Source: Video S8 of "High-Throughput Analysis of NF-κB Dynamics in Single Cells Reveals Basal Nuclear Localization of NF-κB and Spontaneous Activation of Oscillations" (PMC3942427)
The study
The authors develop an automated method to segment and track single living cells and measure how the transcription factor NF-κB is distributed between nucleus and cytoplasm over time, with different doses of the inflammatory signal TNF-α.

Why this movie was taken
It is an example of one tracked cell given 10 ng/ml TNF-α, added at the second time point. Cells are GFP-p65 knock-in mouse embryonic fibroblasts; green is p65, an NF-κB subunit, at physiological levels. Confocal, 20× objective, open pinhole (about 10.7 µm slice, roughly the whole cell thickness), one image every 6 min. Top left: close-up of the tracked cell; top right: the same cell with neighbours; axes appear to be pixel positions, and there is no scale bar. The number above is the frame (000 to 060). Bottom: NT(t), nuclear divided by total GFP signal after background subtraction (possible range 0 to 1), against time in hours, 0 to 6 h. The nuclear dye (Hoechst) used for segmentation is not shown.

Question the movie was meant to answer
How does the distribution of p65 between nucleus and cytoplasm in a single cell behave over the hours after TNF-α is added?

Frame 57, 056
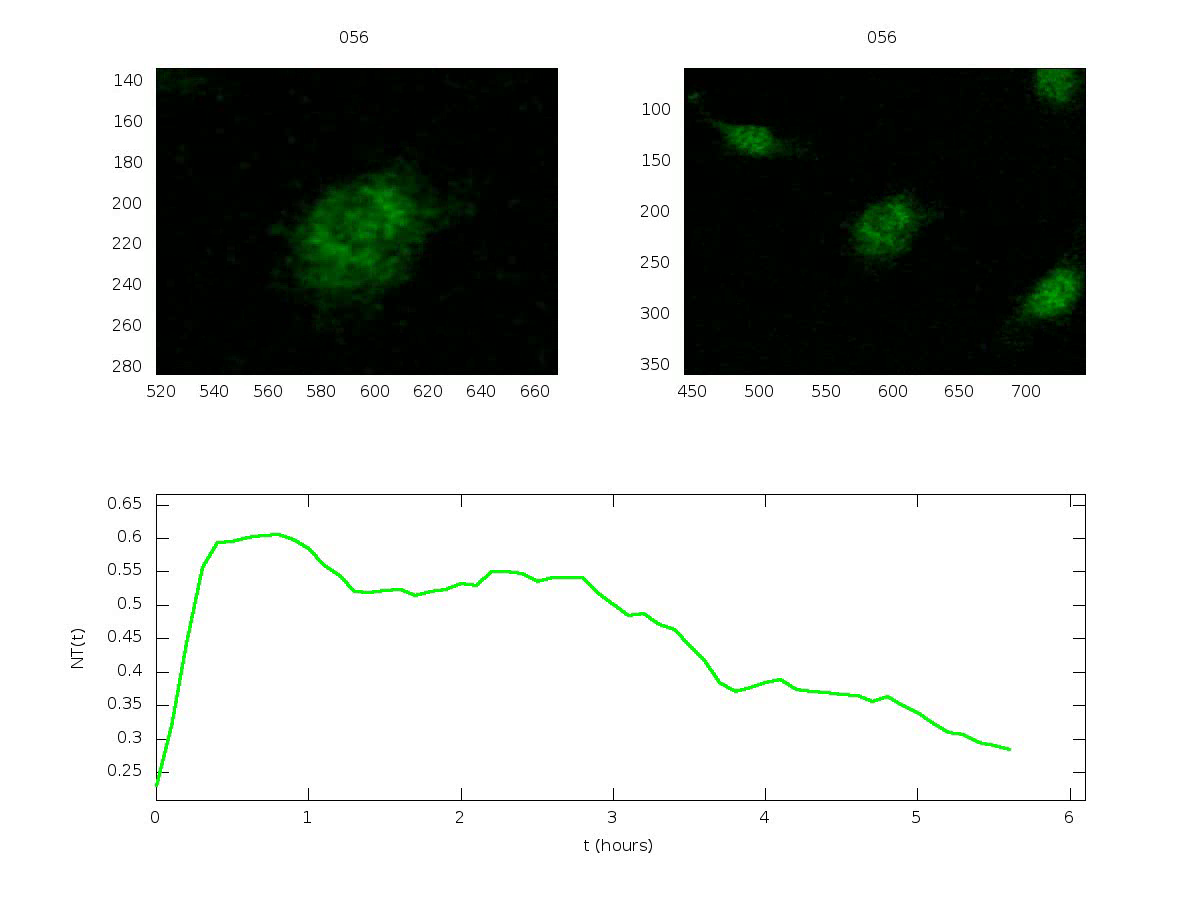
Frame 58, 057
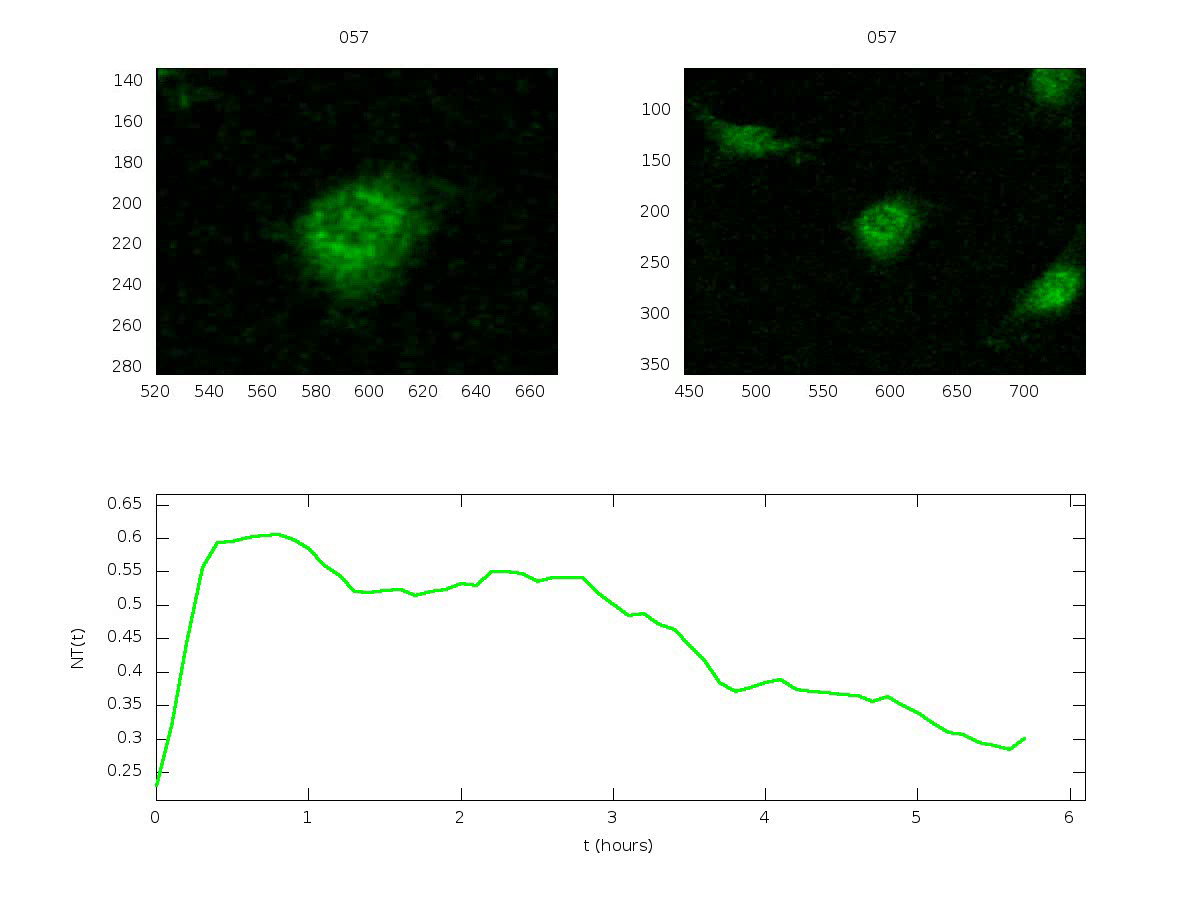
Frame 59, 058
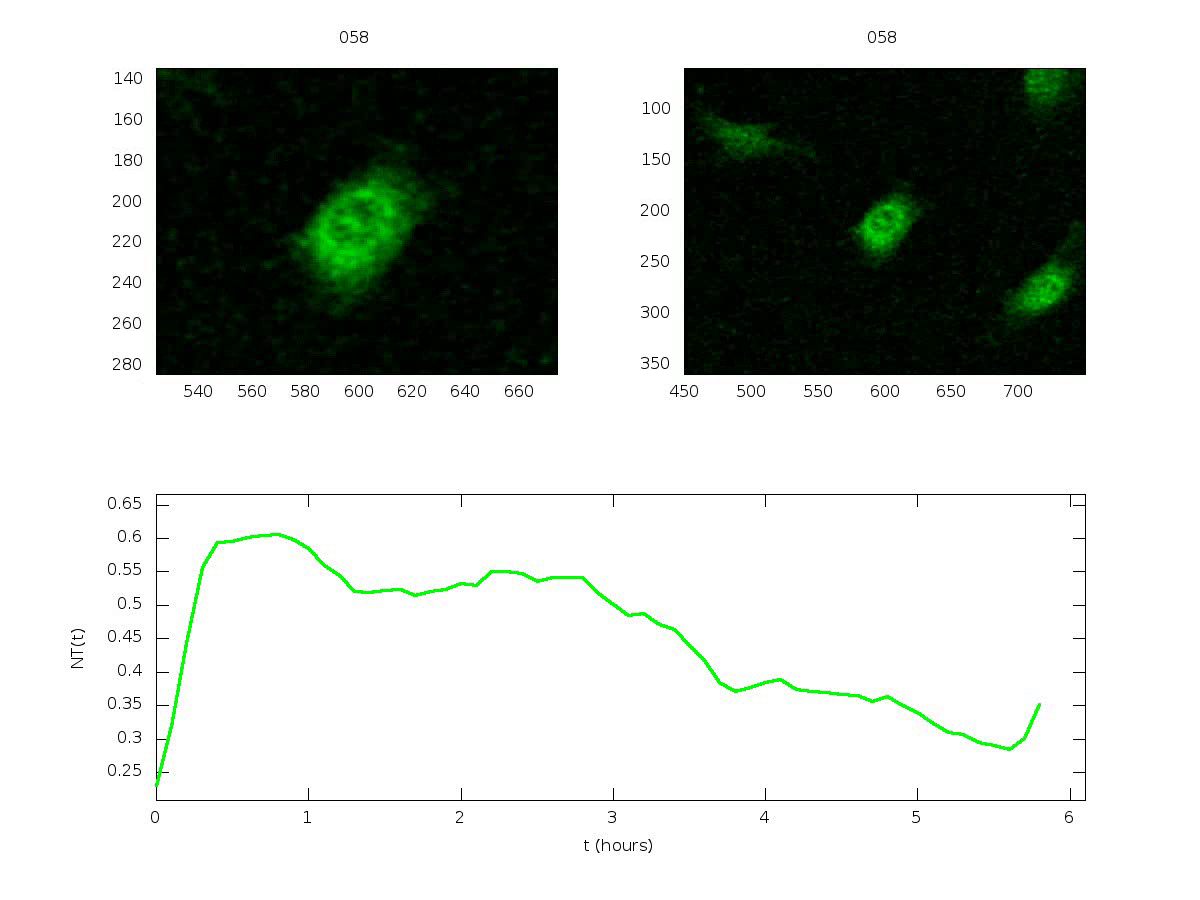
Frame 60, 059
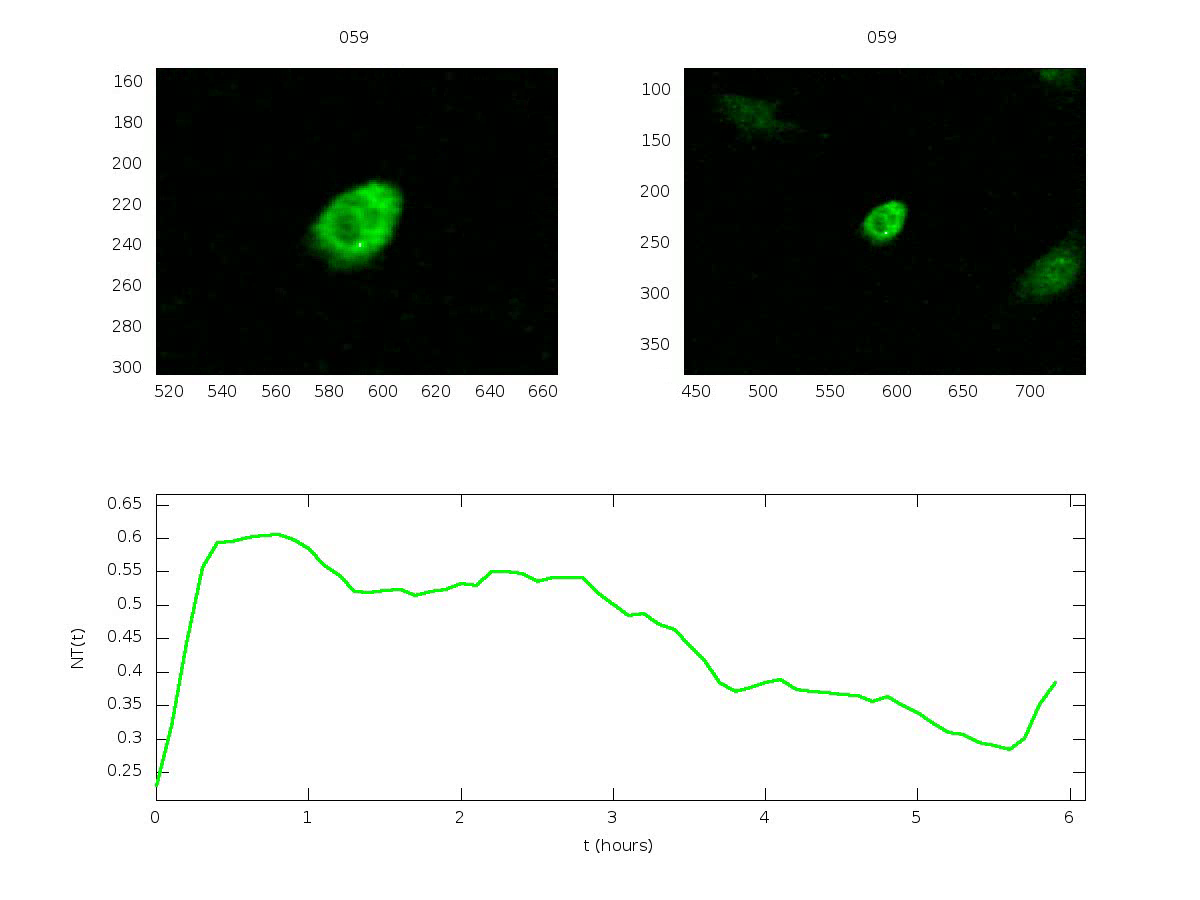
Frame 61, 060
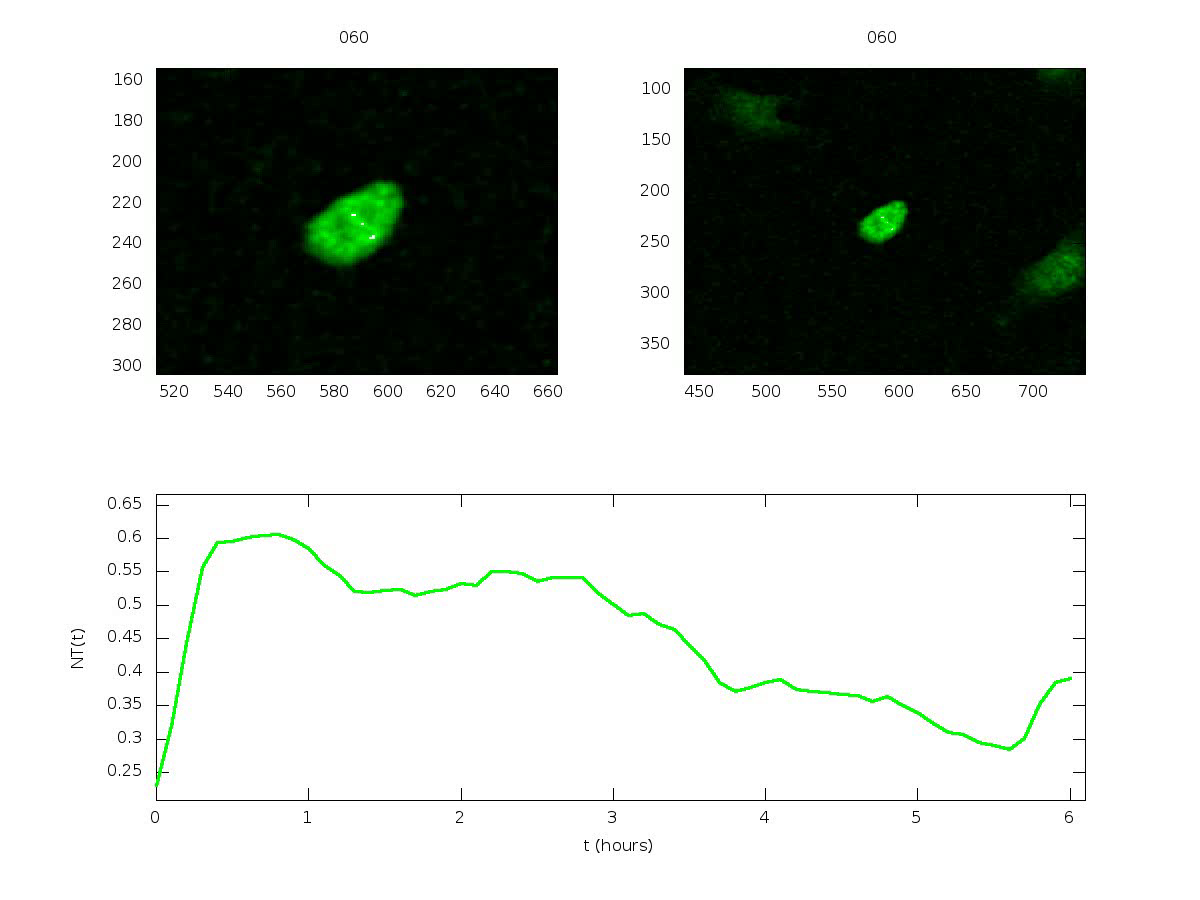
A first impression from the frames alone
Abrupt single-cell contraction after p65 has mostly returned to the cytoplasm. Seen: in about 12 to 18 minutes the tracked cell narrows and loses its faint margins. It then becomes a small, dense, smooth-edged body, while both well-resolved neighbours stay spread. This begins just after NT reaches its late minimum, about 0.285. Background: fibroblasts round up before mitosis, and TNF-α can kill cells whose NF-κB survival programme is inadequate. Inference: the smooth, unblebbed surface favours mitotic entry, but detachment or early death is not excluded. If division is the cause, the last part of this trace is a cell-cycle event and not an NF-κB response.

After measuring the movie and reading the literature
Tracked cell rounds up; trace end is unreliable
In the last 18 minutes of this movie the one tracked cell pulls in to half its area, as cells given the same dose do when they divide or die, and the change of shape may be enough to explain the final rise of its "nuclear NF-κB" curve.

What decides this cell's fate is missing: its Hoechst image, any frame after 6 h, and the nuclear outline. The contraction is seen; its cause is untested.

The tracked fibroblast (1 of 1) contracts at the end of the movie, while 2 of 2 measured neighbours keep their area. Its close-up area falls from 15,001 panel pixels at clock 057 to 6,388 at 060, its outline becomes smooth and its mean signal more than doubles. Brightening and margin retraction come first, at 057-058; most shrinkage then happens in one 6-minute interval. The final body is lemon-shaped, not round.

The first reader took the smooth surface as favouring mitosis. Video S5, the same dose over 15 h, tests that in one independent field. By eye I found two clear divisions, one probable division and five death-like ends. All divide or die after contracting, so contraction decides nothing. Nor does smoothness: cells 028 and one near 460,490 were smooth just after collapse, and 028 blebbed about 40 minutes later. Our cell lies between the templates. For mitosis speak its lead-in, seen in 2 of 2 clear divisions, and its timing: those divisions came at 5.5-6 h, and 5 of 5 deaths after about 9 h. Against it speak its elongated shape, its 2.3-fold brightening (1.5-fold in dividing cell 005), and exceptions to the lead-in rule: death 027 was graded and the probable third division was abrupt. I put mitotic entry at 48%, death at 42% and detachment or transient contraction at 8%. The mitosis reading is neither supported nor refuted.

The curve deserves a separate caution. NT is signal inside the nuclear outline over signal inside the cell outline, in projection. If p65 were even and the nuclear outline fixed, halving the cell's area would lift NT from 0.285 to about 0.58; the plotted value is 0.385. Nuclear import is thus not needed, about 70%, for this one cell. That is arithmetic on an assumption: the outline shrank in S5 cell 005, the dark spot fades at the last frame, which import would also give, and direct NT measurement failed.

The paper already says that cells with strongly changing nuclei, indicating mitosis or apoptosis, are discarded. The passages read do not mention this ending. Of the figures I opened 4 and 5; Figure 5D stops at 3.5 h. Figures 7 and 8 were known only from text. The check that overlying cytoplasm is small was made in unstimulated cells. Rounding before division or death is textbook biology, so only this instance is new. The last 18 minutes of this trace should not be read as an NF-κB response without the Hoechst channel.

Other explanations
1) Early death, about 42%. FOR: 5 of 5 S5 deaths (027, 003, 026, 028, near 460,490) contract to about half to two-thirds of their area and brighten 1.6 to 2.9-fold. Cell 028 was smooth and elongated with a dark centre in its first collapsed frame (solidity 0.964, axis ratio 0.71) and blebbed about 40 min later; the cell near 460,490 was also smooth at first (0.951). So a smooth surface does not exclude death, against the first reader's argument. AGAINST: 4 of 5 collapsed in a single frame; 003, 026 and 027 were rougher (0.90-0.93); all began later than 6 h. Deaths are judged by blebs and bright remnants, with no caspase marker. 2) Detachment or contraction with re-spreading, about 8%: the clip ends too soon; not systematically searched for in S5. 3) Focus, display or splice artefact, below 2%: 2 of 2 neighbours keep area and position.

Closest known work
PMC3942427 (source, passages opened) is the nearest: it already states that mitotic and apoptotic cells must be excluded. What is left as new is only that the end of example Video S8 shows such an event. PMC4869934 (passages opened): RelA followed across divisions in HeLa and SK-N-AS cells, with responses depending on cell-cycle phase; it does not, in the passages read, treat rounding as a distortion of a nuclear ratio. PMC10928192 (passages opened): review of TNF survival and death in single cells. PMC2747007 (search result only): oscillations in GFP-p65 knock-in MEFs.

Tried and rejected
The first measurement segmented the white figure margin; a check replaced it. S8's cell is not in S5's field, so its fate could not be followed. S7's cell matches S5 cell 026 by position and neighbour. Automatic detection of compact cells in S5 gave many false hits, so event counts are by eye and not exhaustive. Direct NT measurement in dividing cell 005 failed because label text broke the contours. Size metrics for the second division were spoiled by the frame edge, so it rests on the pictures. A compact S2 cell with a bent Hoechst nucleus stayed detectable over 100 frames and is no clean mitosis template. S5 metrics carry errors from overlaid labels.

